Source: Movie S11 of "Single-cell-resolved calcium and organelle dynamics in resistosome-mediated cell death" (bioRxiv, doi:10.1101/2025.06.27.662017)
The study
The authors use a copper-inducible system in Nicotiana benthamiana leaves to switch on the pathogen effector AVRblb2. The sensor receptor Rpi-blb2 detects it and activates the helper immune receptor NRC4, a pathway that leads to hypersensitive cell death. They film living cells to follow calcium, organelles, membranes and cytoskeleton.

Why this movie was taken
It is the actin part of the series. Leaves transiently express Rpi-blb2, copper-inducible AVRblb2, the copper-responsive activator CUP2-p65, LifeAct-mOrange2 and NRC4-GFP; copper was applied two days after infiltration, before confocal imaging. Three panels show the same field: left, LifeAct-mOrange2 (magenta, labels actin filaments); middle, NRC4-GFP (yellow, shows where NRC4 is); right, merge. The printed clock (read as h:min:s) runs from -00:12:14 to 00:19:43, about 13 s per frame over 150 frames. Zero is a reference point the authors set from the NRC4-GFP channel, not the time of copper addition. Scale bar 20 µm. Whether the plants are wild type or nrc mutant is not stated for this movie.

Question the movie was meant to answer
What do the actin label and NRC4-GFP each do over time after the effector is induced, and how do any changes in the two channels relate in time?

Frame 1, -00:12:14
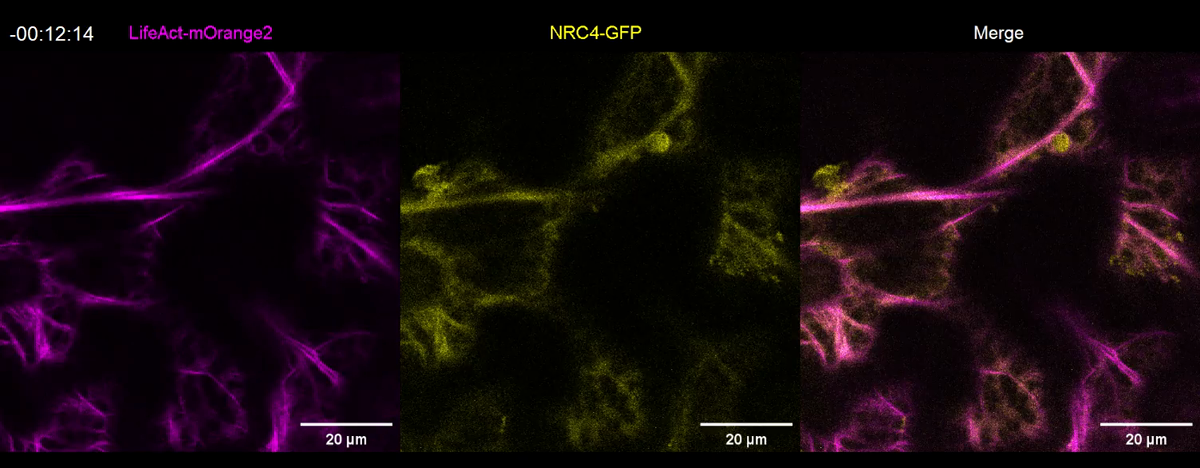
These are leaf epidermal cells, in which a huge central vacuole presses the cytoplasm into a thin layer against the wall, crossed by strands. Actin bundles run through this cytoplasm; in plant cells generally, they are tracks on which myosins drive streaming and position organelles. NRC4 is a helper immune receptor. From other work, it is mainly cytoplasmic at rest. Once Rpi-blb2 senses AVRblb2, NRC4 assembles into resistosomes that gather as puncta at the plasma membrane, where they are thought to let calcium in and trigger death. The experiment asks whether the actin network changes before, with or after NRC4 does.

Copper has already been given, so AVRblb2 is probably accumulating, but the cells still look organised. LifeAct marks long, thick bundles and finer branching filaments at the cortex, with no general fragmentation. NRC4-GFP is mostly diffuse and faint, filling the same cytoplasm and outlining dark areas that are probably vacuole. Its overlap with bundles probably reflects shared strands rather than binding to actin. A few grainy patches and a round body about 5 µm across, poor in LifeAct, stand out; they could be plastids, perhaps with autofluorescence, or local NRC4 accumulations. They alone do not show that resistosomes have formed, and one frame cannot show streaming.

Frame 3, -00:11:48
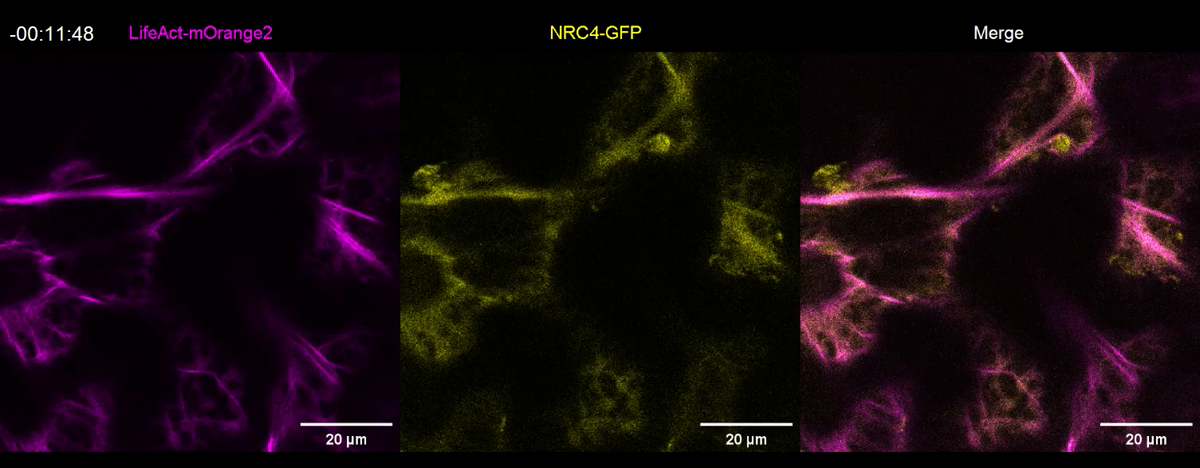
The cytoplasm is still alive and mobile: within 26 s the actin network reshapes without breaking down. In the lobe on the right, a bent bundle straightens, and the thick bundle below it spreads into a broader band. The bundle along the upper strand loosens, and in the lower left lobe a few distinct cables give way to a finer mesh. Sliding, bundling and unbundling of filaments, pulled by myosin, probably explain this, though a slight focus shift could add to it. Such remodelling is normal in healthy epidermal cells, so it is not yet a sign of the immune response.

NRC4-GFP redistributes with the cytoplasm, filling the broadened band and spreading more evenly through the lower left lobe around dark gaps. This supports shared cytoplasm rather than actin binding. No new puncta appear. The round body and grainy patches stay put while filaments move; a curved LifeAct rim now borders the body, compatible with actin cradling a plastid, but its identity remains open.

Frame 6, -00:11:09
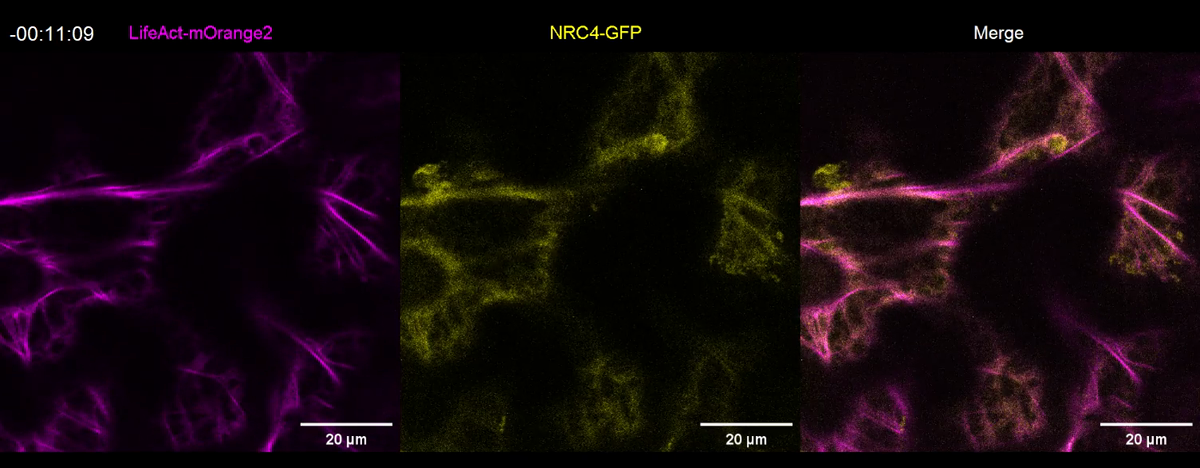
The actin network keeps reorganising, in both directions: some cables tighten while others loosen, as expected of a living, streaming cortex. Over 39 s, the broad band in the right lobe resolves into a sharp, straight bundle beside the existing one, with fine filaments fanning out below. NRC4-GFP leaves its concentrated streak there and spreads more evenly through the lobe, with only faint lines along the bundles. The earlier broadening was therefore probably partly a passing pool of cytoplasm carrying unbound LifeAct, rather than filaments simply unbundling.

In the upper cell, the long diagonal bundle loosens, cytoplasm gathers around the round body, and a thin cable tightens along the strand's edge just beneath it. Myosin-driven sliding or bundling could do this, as could filaments moving into focus. The body itself barely moves, so it is probably held in place while the cytoplasm around it rearranges. NRC4 forms no new puncta, and actin shows no lasting loss.

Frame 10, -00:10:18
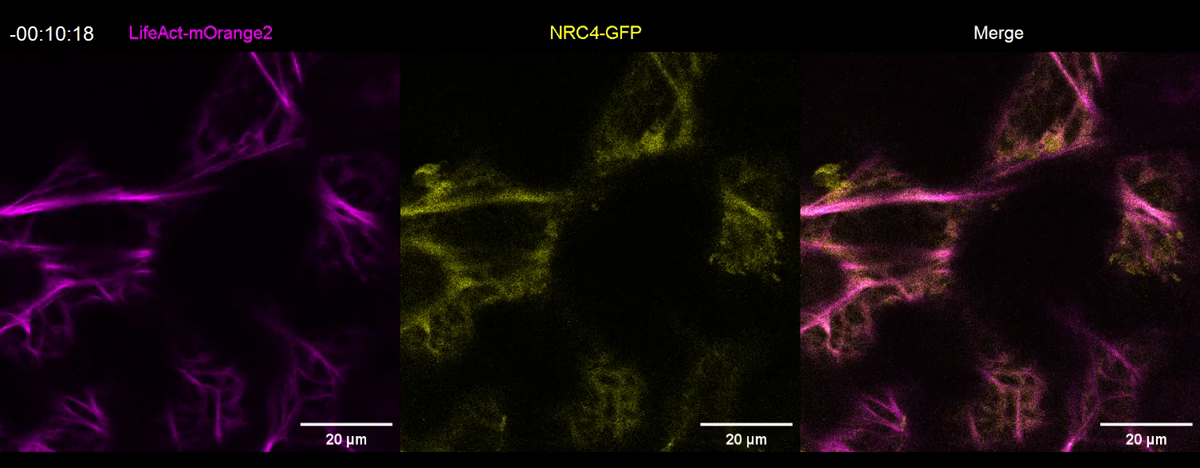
Actin is still being rebundled rather than lost, and over these 51 s filaments gather in some places and separate in others. In the lower left lobe, the cables that framed a triangle draw together stepwise into one thick, forked cable, which then bends, so it is probably not under steady tension. In the right lobe, two long, straight bundles hold at first, then in the last 25 s give way to a shorter, thicker, bent bundle with a frayed end. Meanwhile, filaments peel away from the main strand beside the grainy patch and spread into a fine mesh. Zippering by crosslinkers and pulling by myosin could produce all this.

NRC4-GFP follows the cytoplasm, again concentrating along the right lobe's bundle, and forms no new puncta. The round body stays distinct until the last step, then blurs into its surroundings; it may have shifted or left focus, so it need not be fixed in place.

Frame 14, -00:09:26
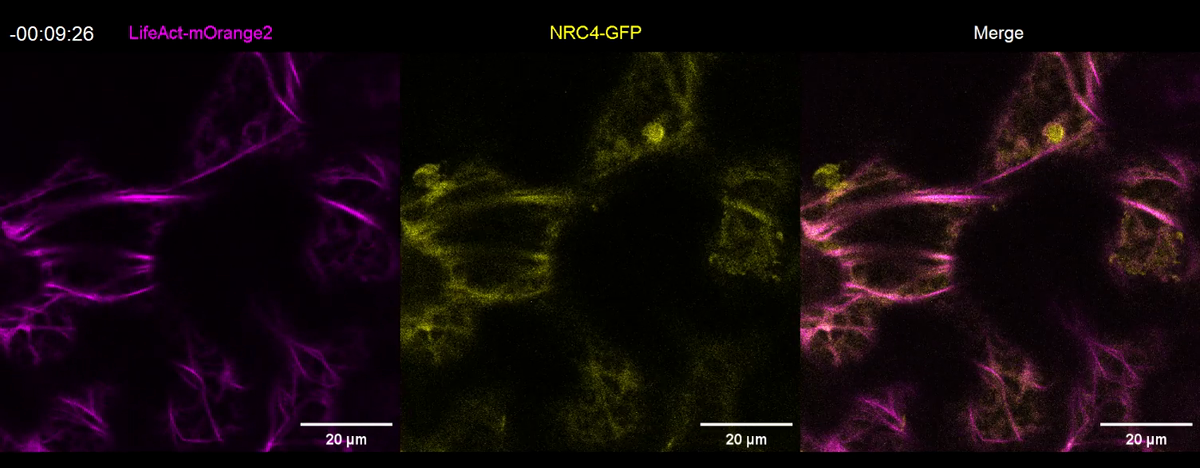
The cortex is still actively rebuilding its actin, joining cables in one place while splitting them in another, with no net loss. In the middle strand, a kinked cable links up with filaments at the strand's far end and is drawn out within about 40 s into one smooth, bowed cable along the edge. Myosin-driven sliding with annealing or crosslinking could do this, and the smooth curve suggests it follows the cytoplasm's boundary. The thick bundle above separates into parallel cables, its near end looping and then fraying. The forked cable in the lower left lobe holds until the last 13 s, then opens into a mesh.

NRC4-GFP remains diffuse and follows these strands, without new puncta. The round body becomes distinct again near its earlier place, with a LifeAct rim, so its blurring was probably a brief shift in depth. Its reappearance is therefore not evidence of NRC4 accumulating there.

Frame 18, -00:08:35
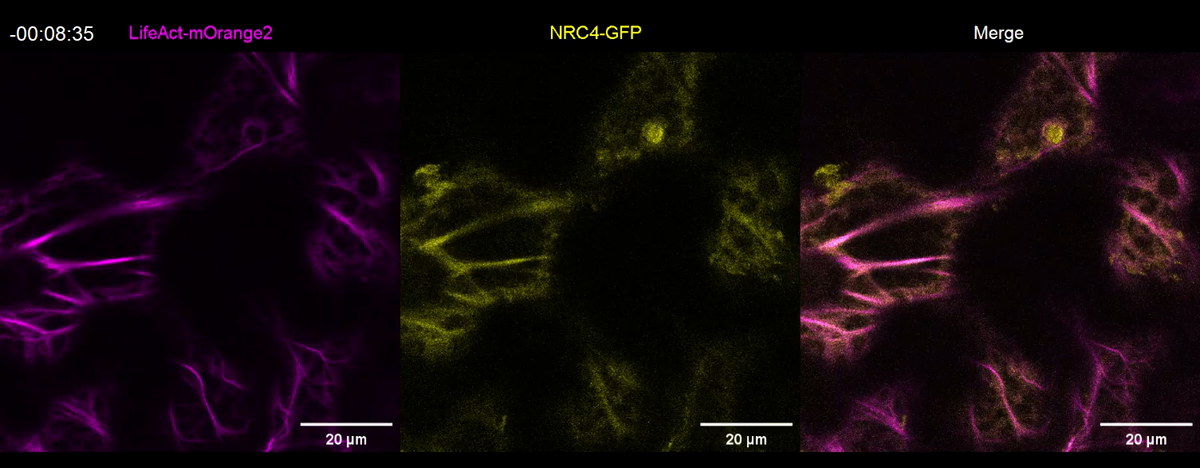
The cytoplasmic strands are still being remodelled, and actin cables and cytoplasm move together. In the middle strand, separate filament segments along the upper edge line up by -09:01 into one straight cable, which then tilts as its junction with the neighbouring bundle shifts inward and sharpens into a wedge around the probable vacuole. Myosin pulling and crosslinking, with vacuolar membrane tension shaping the strand, could do this. The bowed cable along the opposite edge proves short-lived, its far half dissolving into diffuse cytoplasm. The lower left lobe's mesh gathers into roughly parallel cables, while the right lobe's bundle frays.

NRC4-GFP now makes a clear line along the new cable, probably because cytoplasm is squeezed into a thin sleeve around it. Bleed-through from LifeAct is unlikely to explain it all, since equally strong bundles in the lower lobes carry little NRC4 signal. No new puncta form, and the round body keeps its LifeAct ring.

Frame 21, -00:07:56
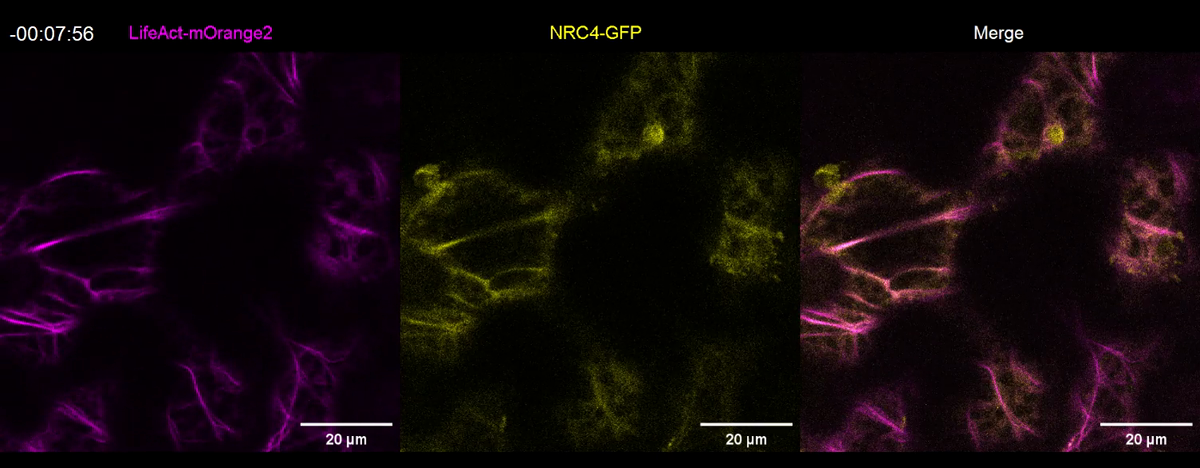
The transvacuolar strand network is rearranging its junctions, and a strand can outlast much of its thick actin bundle. In the middle strand, the straight cable first forks at its far end and strengthens a side branch (-08:22). Its branch point is then drawn toward the opposite edge, so by -07:56 a kinked Y-junction borders an oval gap, probably vacuole. Myosin pulling and the tension of the vacuolar membrane could shift the junction this way. LifeAct dims markedly along this path while NRC4-GFP still outlines it, which supports NRC4 lying in the cytoplasmic sleeve and further weakens bleed-through as the explanation.

Elsewhere actin is gained: a curved cable builds beside the grainy patch from -08:22, and the upper bundle becomes a narrower line. In the upper cell, the thin cable under the round body gives way to a mesh around dark gaps, through unbundling or filaments entering focus. This is turnover rather than collapse, and NRC4 shows no clear new puncta.

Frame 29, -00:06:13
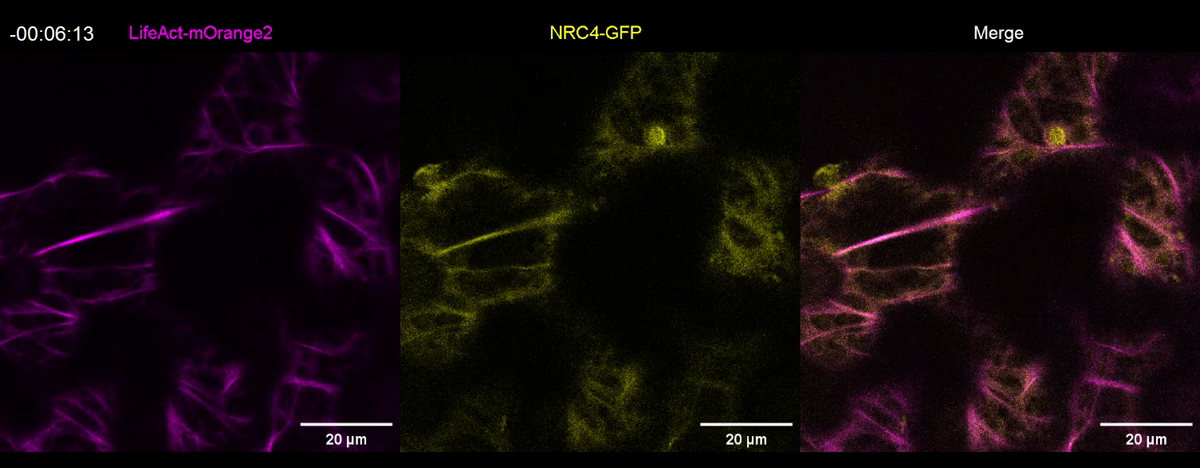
The middle strand's actin settles into a simpler layout, probably because tension pulled its junction apart. The kinked Y-junction persists at -07:43, but by -07:18 it has come undone, leaving one nearly straight cable along the upper edge and a bowed one opposite. This layout then lasts about a minute. A kink released into a straight line suggests a strand under tension, from myosin or the vacuolar membrane, although filaments could also have reattached elsewhere.

The diagonal bundle above tightens into a straighter, more compact cable, with an NRC4-GFP line along it. Just below the middle strand, filaments zipper into one thick bundle by -07:18, then splay apart from -06:52. A cable also re-forms beneath the round body.

In the right lobe, NRC4-GFP fills in around -07:05, then withdraws around a dark gap as bundles sharpen, consistent with moving cytoplasm and vacuole. NRC4 forms no clear new puncta, so actin turnover still precedes any visible NRC4 change.

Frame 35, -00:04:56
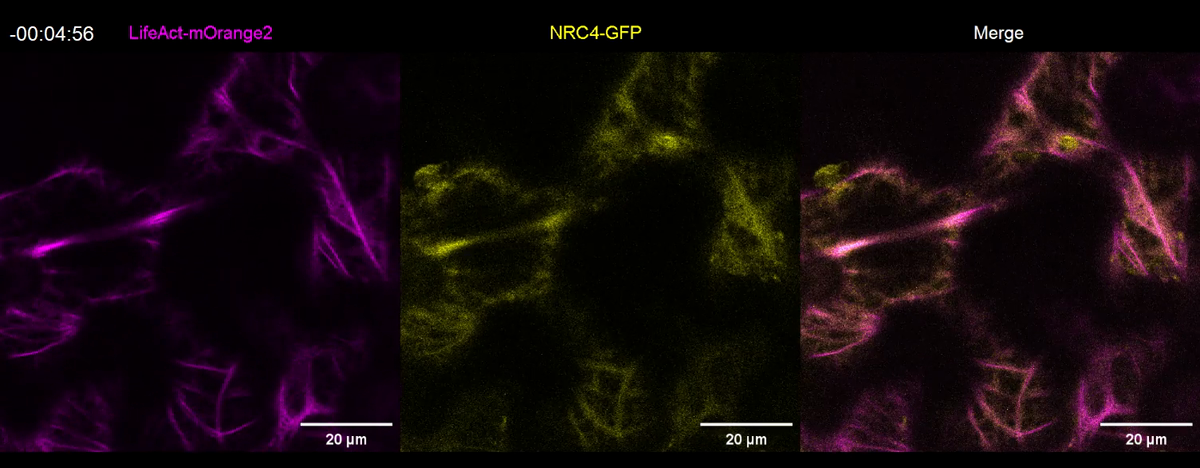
The actin network is still turning over rather than failing, with cables lost in one strand while new ones form in another. In the right lobe, a long cable assembles along the outer side from -05:48, is sharp and straight by -05:22, then splits into neighbouring filaments. Over the same minute, the middle strand's upper cable thins and disappears, and the diagonal bundle bows and broadens, as if tension along it had eased.

Below, one lobe arranges its filaments into a herringbone along a central cable by -05:22. In its neighbour, a straight cable gives way to a branched node that opens into a loop around a dark gap, probably vacuole. That neighbour shows very little NRC4-GFP yet remodels as vigorously, which suggests ordinary turnover rather than an NRC4 effect.

In the upper cell, the cable under the round body dissolves by -05:22 and cytoplasm gathers around the body, blurring its outline. NRC4-GFP follows the cytoplasm, broadening with the diagonal strand, without clear new puncta.

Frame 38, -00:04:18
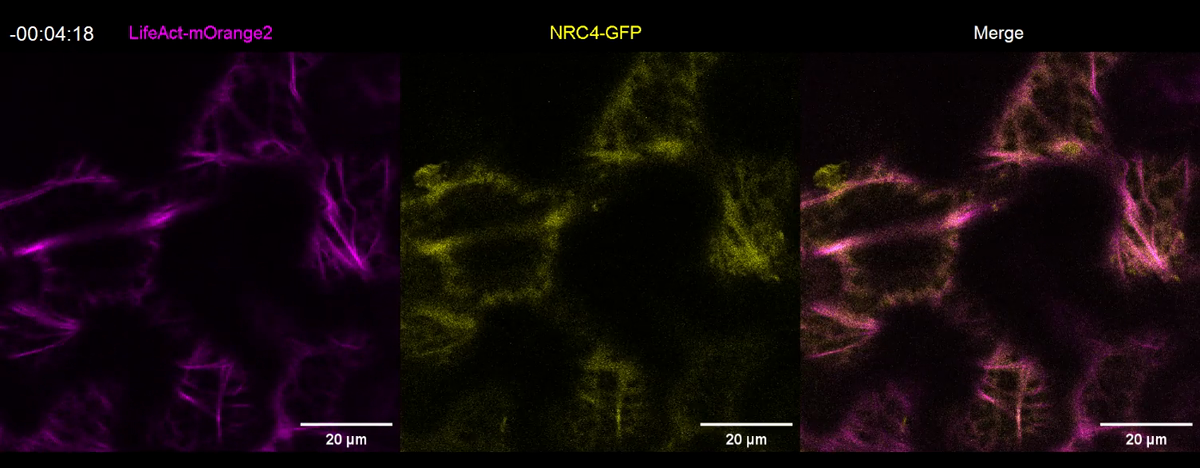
Actin is still being taken apart and rebuilt cell by cell, with no general loss. In the right lobe, the long outer cable separates by -04:31 into bundles that converge near the lobe's lower end, and by -04:18 a wavy filament lies beside them. The waves suggest that this filament is slack, probably released from a crosslink or an anchor, while its neighbours remain straight.

In the lower cell with little NRC4-GFP, the loop closes into a broad band by -04:43, then thins and dims; cytoplasm moving through or out of focus could contribute. The upper cell rebuilds a cable along its edge beneath the round body by -04:31, and the cable beside the grainy patch also strengthens.

NRC4-GFP spreads out as the diagonal bundle loosens, yet sharpens along the central cable of the herringbone lobe, again fitting cytoplasm sleeved around actin. A faint speck at the diagonal strand's tip persists throughout; it could be a vesicle or a small NRC4 cluster, but it is not clearly new.

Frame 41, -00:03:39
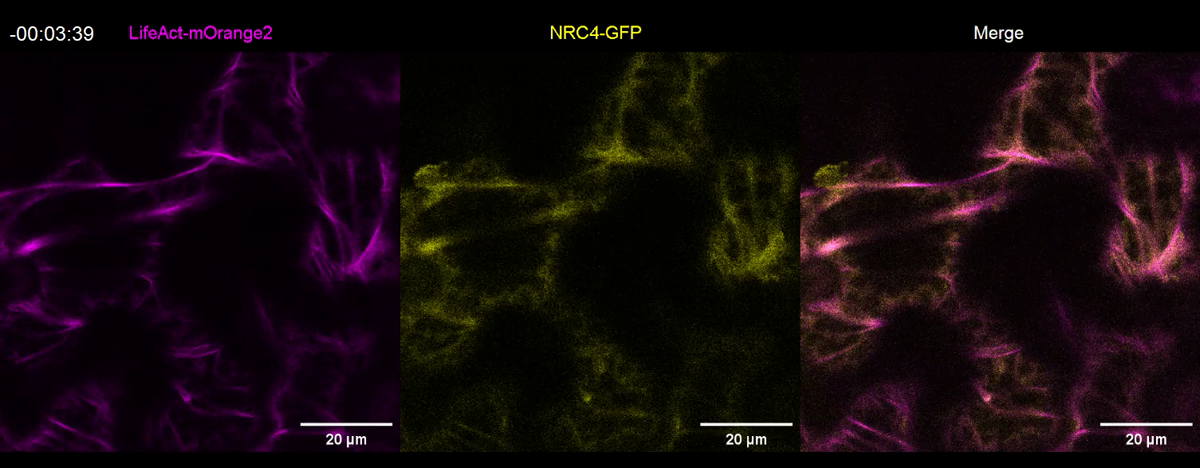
The actin network builds a long new cable while taking older ones apart, so turnover still looks balanced. Beside the grainy patch, filaments align by -03:52 with others from the upper cell's corner, and by -03:39 they form an almost continuous cable. Myosin sliding, annealing or crosslinking could join them. Actin cannot cross a wall, so the "upper cell" and these strands are probably parts of one lobed cell, unless two cables merely abut.

In the right lobe, the slack, wavy filament straightens, presumably under renewed tension. The main bundle thins in its lower half as a curved one opposite strengthens, leaving a fan that converges at the base. NRC4-GFP withdraws into these strands and the base around dark gaps, probably vacuole.

The herringbone lobe loses its central cable by -04:05, and its NRC4 line goes too, supporting cytoplasmic sleeving. A spot there contains both NRC4-GFP and LifeAct, so it is probably a bundle end rather than an NRC4 cluster. The speck at the diagonal strand's tip stays in place at its earlier brightness, so it is not a cluster forming now. The round body becomes indistinct.

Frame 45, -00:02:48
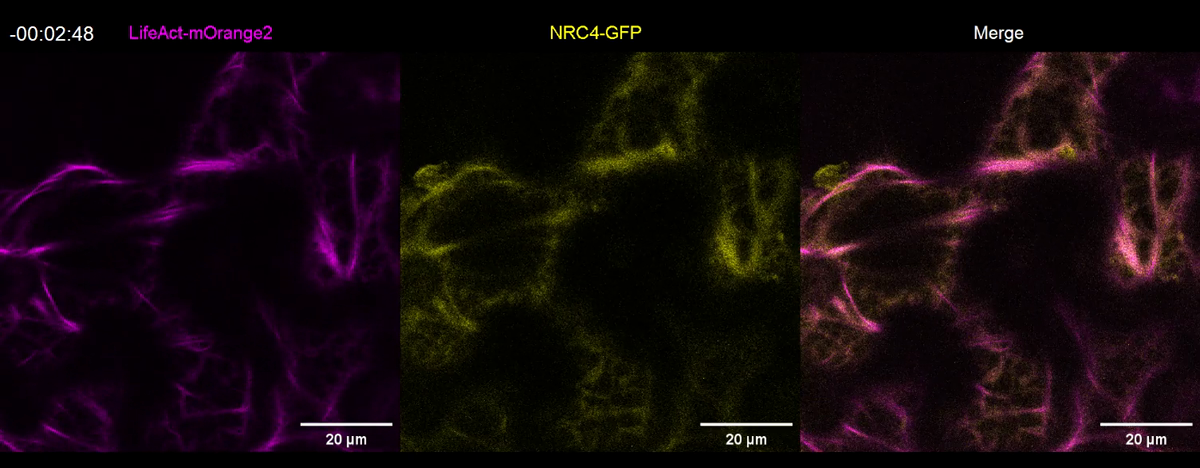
The cell cannot hold its new long cable: within about half a minute it parts, consistent with tension exceeding its crosslinks or anchors. By -03:13 the part beside the grainy patch has pulled away from the upper corner and bows outward into an arch that persists, as a slackened, bent bundle would. At the corner, the remaining filaments separate, then zipper into one thick band by -02:48. A curved cable also grows from the middle strand into the lower left lobe.

The right lobe's fan gathers into a V by -03:01, its inner filaments merging and NRC4-GFP concentrating with the cytoplasm along that arm. The herringbone lobe's spot disperses, supporting a transient bundle end.

The round body becomes distinct again, rich in NRC4-GFP signal but poor in LifeAct. Two smaller specks at the right lobe's outer edge stand out more as cytoplasm leaves them, but they have held the same places since the movie began, so they are not resistosome puncta forming now; autofluorescent plastids or wall material could explain them. Actin is still remodelling without net loss.

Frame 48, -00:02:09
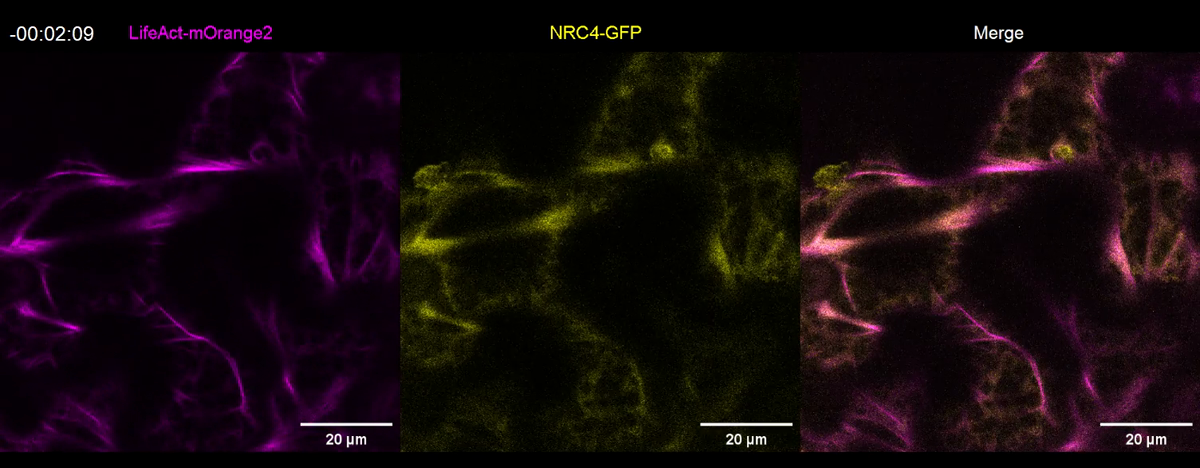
The cell is still building long actin cables quickly, now along the edge of the herringbone lobe. There, filaments extend from the base of the middle strand at -02:35 and by -02:22 form one curved cable about 40 µm long, while the lobe's cross-filaments fade. Assembly this fast points to existing filaments sliding and bundling together, perhaps with new polymerisation, although entry into focus could add to it. A faint NRC4-GFP line follows the cable, again fitting a thin cytoplasmic sleeve.

In the right lobe, the V comes apart: one arm dims from its far end, while the other compacts into a wedge that keeps concentrated NRC4-GFP. The diagonal strand thickens in both labels together, so cytoplasm is probably pooling there rather than NRC4 being recruited. The bent arch near the grainy patch flattens and splits into separate filaments.

A LifeAct ring closes more clearly around the round body, consistent with actin caging an organelle. NRC4 shows no clear new puncta, and actin shows no general loss.

